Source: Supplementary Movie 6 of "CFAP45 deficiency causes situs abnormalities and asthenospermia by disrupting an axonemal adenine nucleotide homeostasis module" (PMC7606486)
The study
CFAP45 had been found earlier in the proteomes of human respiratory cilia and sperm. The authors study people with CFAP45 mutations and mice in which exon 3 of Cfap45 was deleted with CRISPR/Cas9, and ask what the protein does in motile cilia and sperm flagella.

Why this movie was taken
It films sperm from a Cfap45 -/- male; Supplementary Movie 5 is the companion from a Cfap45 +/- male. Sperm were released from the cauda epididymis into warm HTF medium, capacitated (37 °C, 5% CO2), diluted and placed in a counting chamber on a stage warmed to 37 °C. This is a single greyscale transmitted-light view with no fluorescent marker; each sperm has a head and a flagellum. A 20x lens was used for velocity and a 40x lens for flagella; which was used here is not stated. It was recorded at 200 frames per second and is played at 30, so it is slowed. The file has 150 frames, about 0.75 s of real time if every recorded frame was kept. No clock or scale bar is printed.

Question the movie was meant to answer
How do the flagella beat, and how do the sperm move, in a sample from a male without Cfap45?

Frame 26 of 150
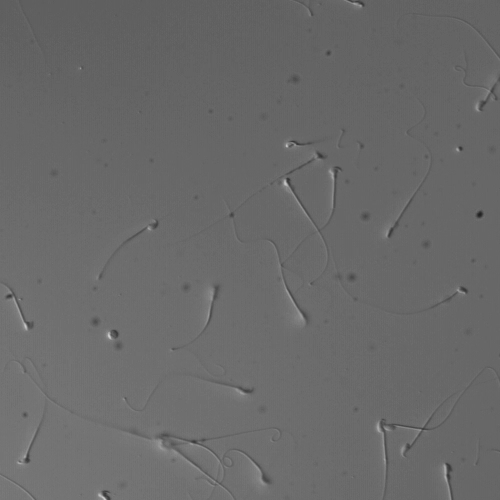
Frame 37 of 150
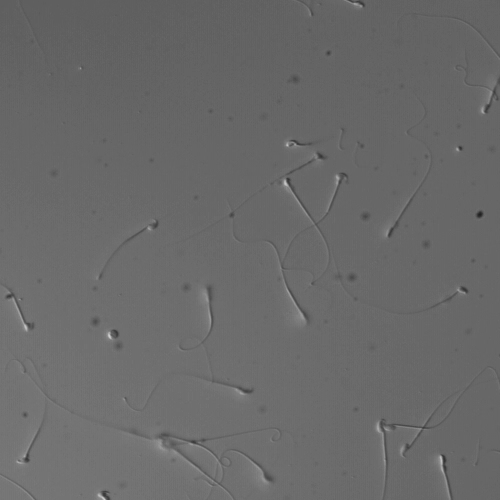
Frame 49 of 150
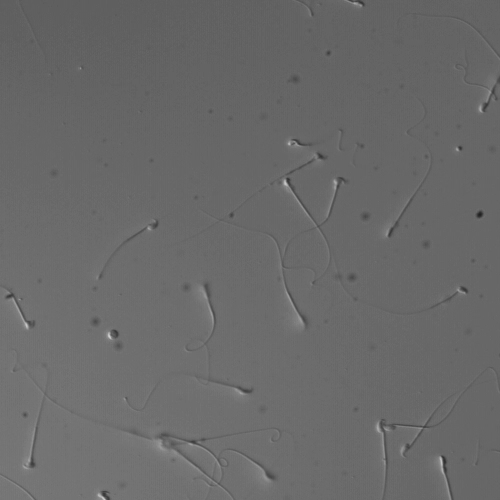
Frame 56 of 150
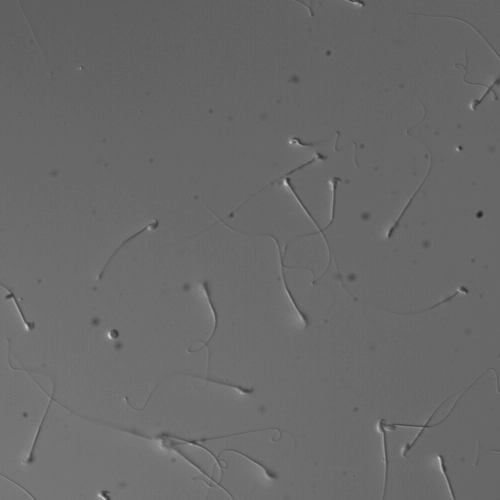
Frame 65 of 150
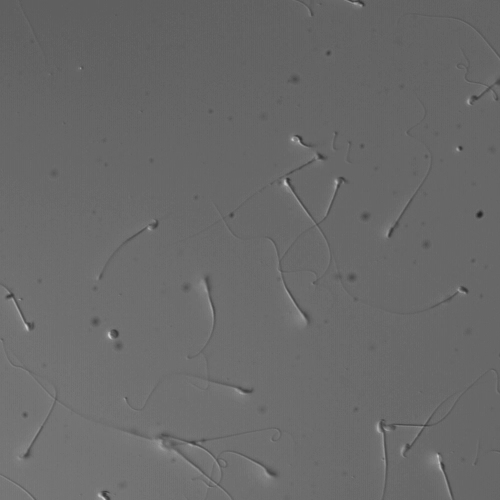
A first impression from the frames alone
Bends of both signs stall distally as mirror-image loops. The first bend ends as a tight distal loop around frames 37-60 while the opposite proximal arc waits. That opposite arc later becomes a loop of the other sense around frames 107-141 behind a mirrored proximal arc. Initiation and reversal at the base work both ways, but each bend is held up in the outer tail and over-curls before it can leave. A calcium-type asymmetry or a one-sided dynein fault would be expected to favour one direction. Stalling in both directions points instead (inference) to a distal limit common to both sides, such as poor switching-off, altered bending stiffness or low energy supply in the thin tail. Contact with the neighbour complicates the first loop but much less the second, when the tail lies largely clear of it.

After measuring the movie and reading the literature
One sperm tail pauses, then loops, both ways
In the one mouse sperm without Cfap45 that could be measured, two of two bends, one to each side, almost stopped for about a fifth of a second partway down the tail before moving on, and the loops seen then are best read as the tail leaving the viewing plane, not as bends curling too far.

What is missing comes first. No depth was measured, no second -/- cell was traced, no +/- cell beating this slowly was available, and depth order at the loop crossing was not determined. Everything below concerns one cell and one beat cycle.

In that cell, two of two bends almost stop partway down the tail. The left-bulging bend stays 67-73 px from the neck in frames 14-58 (0.08±0.03 px per frame), then moves out at about 1.7. The right-bulging bend stays at 71-83 px in frames 94-137 (0.15±0.05, creeping at 0.26 later), then moves at about 1.5. Each dwell is about 0.22 s. One bend in each of two heterozygous cells crossed the same stretch at about 4 and 8 px per frame, but those cells beat far faster. Against uniform travel at this cell's own slow beat, the dwell is only about 3-10 times slower (inference).

The first reader's over-curling is contradicted. A bend curling tighter keeps its sign of turning. Here the first bend turns -84 to -106 degrees and then becomes a loop of +269 to +335; the second turns +82 to +89 and becomes a loop of -275 to -310; both revert. A flat smooth curve cannot do this without a cusp, whereas a tail partly pointing along the line of sight can. A strong spot marks the apex at three of four transitions. Against this, similar spots appear in open loops at frames 52 and 58, the fourth transition is weak, and a normalised head-sharpness measure did not change. By eye the head is blurred during loop 1 and sharp during loop 2. I take out-of-plane projection as likely (0.9), but it is inferred.

'Both signs' holds for the bends before they loop, one to each side. During the loops the projected curvature is mostly of one sign, and the head view changes between them, so the two loops may be one shape seen from opposite sides.

Out-of-plane waves in both bends and alternating rolls are known in normal mouse sperm (PMC6023239; PMC4354980). The source paper's Fig. 4l draws -/- tails bent at a fixed outer place, to one side only. What remains new is the timed dwell on both sides, in one cell. Its cause, and any link to Cfap45, is untested: energy supply, switching, stiffness and a failing cell all remain. Three-dimensional tracking of many -/- and slow +/- sperm would decide.

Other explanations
1. Planar over-curling at a distal limit (first reader). For: nearly fixed apex, small loops. Against: loop turning is opposite to its parent bend in 2 of 2. 0.07.
2. Both loops are one 3D form seen from opposite sides after a half-roll. For: the head's view and focus change between them; rolling is known (PMC4354980, PMC6023239); curvature during the loop is of one sign. Against: before looping, the two bends bulge to opposite sides and the left-bulging one stays left through frames 14-64. Not resolved, because depth order at the crossing was not determined. 0.45. If true, the 'both signs' inference is weakened.
3. Tip held by neighbour or glass. For: in loop 1 the tip overlaps the neighbour's tail. Against: the tip moves, and loop 2 lies largely clear. 0.15.
4. Energy supply, switching-off or stiffness of the thin tail. Compatible, untested, not separable. The hold is near mid-tail, not at the thin end. 0.25.
5. A slow or failing cell unrelated to genotype. Not excluded with one cell and no slow +/- cell. 0.45.
Rivals 2-5 can overlap.

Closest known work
Nearest, opened: PMC7606486 (source), Fig. 4l, a bend fixed in the outer tail of -/- sperm. Left as new: timing, hold on both sides, loops; in one cell.
PMC6023239 (opened, passages): wild-type mouse sperm Z-plane waves (about 14 against 17 um XY envelope) with both principal and reverse bends, and alternating rolls. Same: non-planarity and reorientation. Differs: waves travel down the tail with each beat; no hold described in passages read.
PMC4354980 (opened, passages): mouse sperm roll in step with the beat. Differs: normal sperm at several Hz.
PMC3854790 (opened, passages): Cris -/- sperm stay in anti-hook bend, wild type alternates. Differs: one-sided.
PMC10319328 (opened, passages): Cfap52 -/- mice, impaired microtubule sliding; no two-sided pause in passages read.
PMC13288012 (opened, passages): 3D tracking; calls mouse sperm quasi-planar, which goes against strong out-of-plane bending as the norm.
PMC13002332 (opened; only an introduction passage returned): Cfap77, not comparable.
PMC10061002: abstract only.

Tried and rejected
Curvature-maximum apex finder failed outside the loop stage; replaced by lateral extremum. Normalised head sharpness: no change, so it does not support defocus. Synthetic tilted curve: total turning was 0 or 360 deg depending on tilt; it shows that tilt alone can make or remove a loop but does not reproduce the -85 to +269 change and is no evidence about this cell. The +/- sign control used total turning of the distal bend, not the fixed window used for the -/- cell, and was not monotonic (-266 at frame 22, -255 at 24). Other -/- cells were viewed only: lower-left cell bends slowly, one has a permanently curled tip, others move little. Over/under order not determined.

